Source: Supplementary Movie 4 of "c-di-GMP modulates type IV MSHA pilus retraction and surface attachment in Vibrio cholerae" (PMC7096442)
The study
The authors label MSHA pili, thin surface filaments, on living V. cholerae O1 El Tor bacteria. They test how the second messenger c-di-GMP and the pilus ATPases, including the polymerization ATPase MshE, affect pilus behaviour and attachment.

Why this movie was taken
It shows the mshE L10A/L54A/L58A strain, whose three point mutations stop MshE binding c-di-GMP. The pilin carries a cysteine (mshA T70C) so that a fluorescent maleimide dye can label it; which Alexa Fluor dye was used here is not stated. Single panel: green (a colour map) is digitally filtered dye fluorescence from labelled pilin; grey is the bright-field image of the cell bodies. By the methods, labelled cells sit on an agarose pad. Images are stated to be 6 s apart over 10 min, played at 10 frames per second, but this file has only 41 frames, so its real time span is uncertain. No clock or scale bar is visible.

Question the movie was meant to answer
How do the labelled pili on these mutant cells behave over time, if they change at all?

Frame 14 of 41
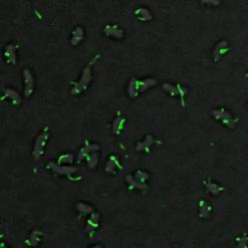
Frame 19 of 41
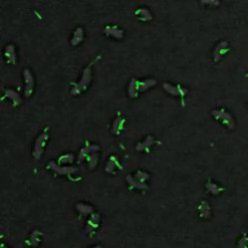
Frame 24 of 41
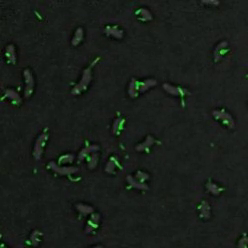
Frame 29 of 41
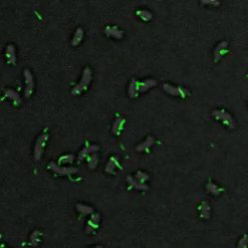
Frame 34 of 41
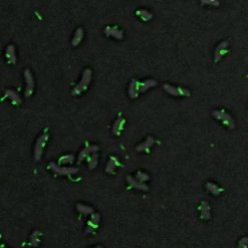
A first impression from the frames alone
A pilus that had been stable for most of the movie straightens, then retracts fully in a few frames, although MshE cannot bind c-di-GMP. Seen: the filament swings to a new angle by frame 7. Through about frame 21 it stays long, with a dim shaft and a brighter far end. Around frames 22-24 it looks straighter and more even, then it shortens to a bent remnant, a spot and nothing by about frame 29, leaving no free piece. Known: PilT normally powers MSHA retraction, and this triple mutant is thought to keep MshE active. Inference: retraction can start and finish without c-di-GMP leaving MshE, and starting it is much slower than carrying it out. The straightening could be the first sign of motor engagement or tension, or only a tilt into focus.

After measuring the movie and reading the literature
Long pilus retracts in a known retraction movie
One surface filament on a cholera bacterium stays out for more than half the movie and then reels in within about five frames, which is the retraction this movie was published to show in this mutant and which a normal cell's filament also does.

What cannot be tested comes first: there is no pilT-null movie, raw data or depth information, so the motor behind this event is taken from the paper, not seen.

Type IV MSHA pili are thin filaments that Vibrio cholerae extends with the motor MshE and withdraws with PilT. Here MshE carries mutations that stop it binding c-di-GMP. The first reader noticed one long filament that stayed out, seemed to straighten, and then disappeared.

The disappearance is real. The outermost point stays about 24-25 px from the pole in frames 7-23, steps inward through 22.8, 20.0, 18.9 and 11.7 px in frames 24-27, becomes a spot at the pole, and is gone by frame 30. The pictures show a shortening rod, a bent stub and a spot, with no fragment. Of 16 elongated structures present at the start, it is the only one lost completely; one more loses its protruding shaft at frames 24-29. Field-wide fading does not explain it, and the cell is not pulled toward the tip.

Two details need correcting. First, the filament was not stable from the start: between frames 6 and 7 it swung about 20 degrees, its shaft dimmed by half, and its tip settled in a new place, where it stayed within about a pixel. A held tip is an inference. Second, straightening does not come first: the bow falls only at frame 24, when the tip is already moving. The shaft does brighten and narrow in frames 22-23, but comparable brightness appeared in frames 9 and 11-14 without retraction. The second filament also brightens, by about 12%, before it bends and shortens, while static spots do not rise as a group. That speaks for a real local change but cannot separate tension from focus, and display processing makes intensity unreliable. In the wild-type movie a pilus swings, dims and brightens before withdrawing over a few frames.

The biological conclusion is already printed. The supplement names this movie as MSHA retraction in this strain, the text cites it, Figure 4d shows very high phage transduction, read as more retraction, and the Discussion states that this c-di-GMP-nonresponsive MshE shows increased extension and retraction. Later work treats the allele as a mimic of c-di-GMP-bound MshE. That starting is slower than finishing describes one filament, with a left-censored wait and an uncertain frame interval; what sets the switch is a recognised open question for another V. cholerae pilus.

Verdict: a genuine, ordinary retraction, about 88% likely, already in the source paper.

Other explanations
1. Tilt or drift out of focus (about 0.06). For: single plane; signal falls and rises between frames; the wild-type pilus in Movie 2 dims in frames 87-89 and returns. Against: ordered shortening to a spot at the pole; no return in frames 30-41.
2. Breakage or detachment (about 0.05). For: at frame 26 the outer part is bright with a dim gap toward the cell. Against: the remnant is at the pole in frames 27-28 and no free piece is seen.
3. Bleaching or display scaling (about 0.01). Against: field-wide green signal is flat late in the movie, 66360 in frame 19 and 66037 in frame 41; 50 static green spots have median ratio 1.02 between frames 22-24 and 17-20, interquartile 0.97-1.06; 13 of 16 elongated structures keep at least 75% of their starting signal at the end.
4. For the brightening only: wobble or refocus rather than motor tension (favoured, about 0.7). For: similar mid-shaft values in frames 9 and 11-14 without retraction; the wild-type pilus brightens at frame 90 yet stays long through about 94. Against, found on rechecking: the second filament also brightens by about 12% (amplitude 77-78 in frames 17-20 to 87 at frame 24, width 3.1 to 2.9 px) and its summed signal rises from about 1270 to 1440 in frames 21-24 before it bends and shortens at 25. Static spots do not rise as a group, so a uniform display change does not explain it; a local focus change could. Its amplitude was already 79 at frames 15-16.
5. Motor-free depolymerisation: not testable here; the paper argues against it from the pilT mutant.
6. Spliced or skipped frames at 24-25, since two cells retract together. No repeated frames, and losses are spread over the movie; skipped frames cannot be excluded because 41 frames do not match 10 min at 6 s.

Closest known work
Nearest: PMC7096442 (opened; source): same strain, same movie, labelled retraction. Left as new: only the per-frame description of one pilus.
PMC9815625 (opened, passages): uses this mshE allele as a mimic of c-di-GMP-bound MshE that extends MSHA independently of c-di-GMP; it did not restore piliation without pilT. No single-pilus timing in the passages read.
PMC6762196 (opened, passages): without PilT, long MSHA pili appear; different mutant.
PMC13249403 (opened, passages): measures dwell time between extension and retraction for the V. cholerae competence pilus and says what sets the switch is poorly understood; different pilus.
Not opened, search listing only: PMC4624765, PMC4624772, PMC5013675 (MshE and c-di-GMP); PMC8213720, PMC6821130 (pilus motors).

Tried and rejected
Fixed-threshold counts were too sensitive to dimming; replaced by a background-subtracted mask after drift correction. Cell pulled toward the tip: not found; a control crop on the lower cells gave an unexplained 1.5-2 px jump in x from frame 23 and was not relied on. My first draft said the second filament showed no prelude; rechecking found a small brightening, so that was withdrawn. Field-wide brightening: not found in 50 static spots. Automatic tracking of the wild-type pilus confuses dimming with shortening (e.g. frames 49 and 89), so its pictures were used as well. Physical speed not calculated: pixel size and frame interval are not secure. Tip not fitted in frames 27-28.

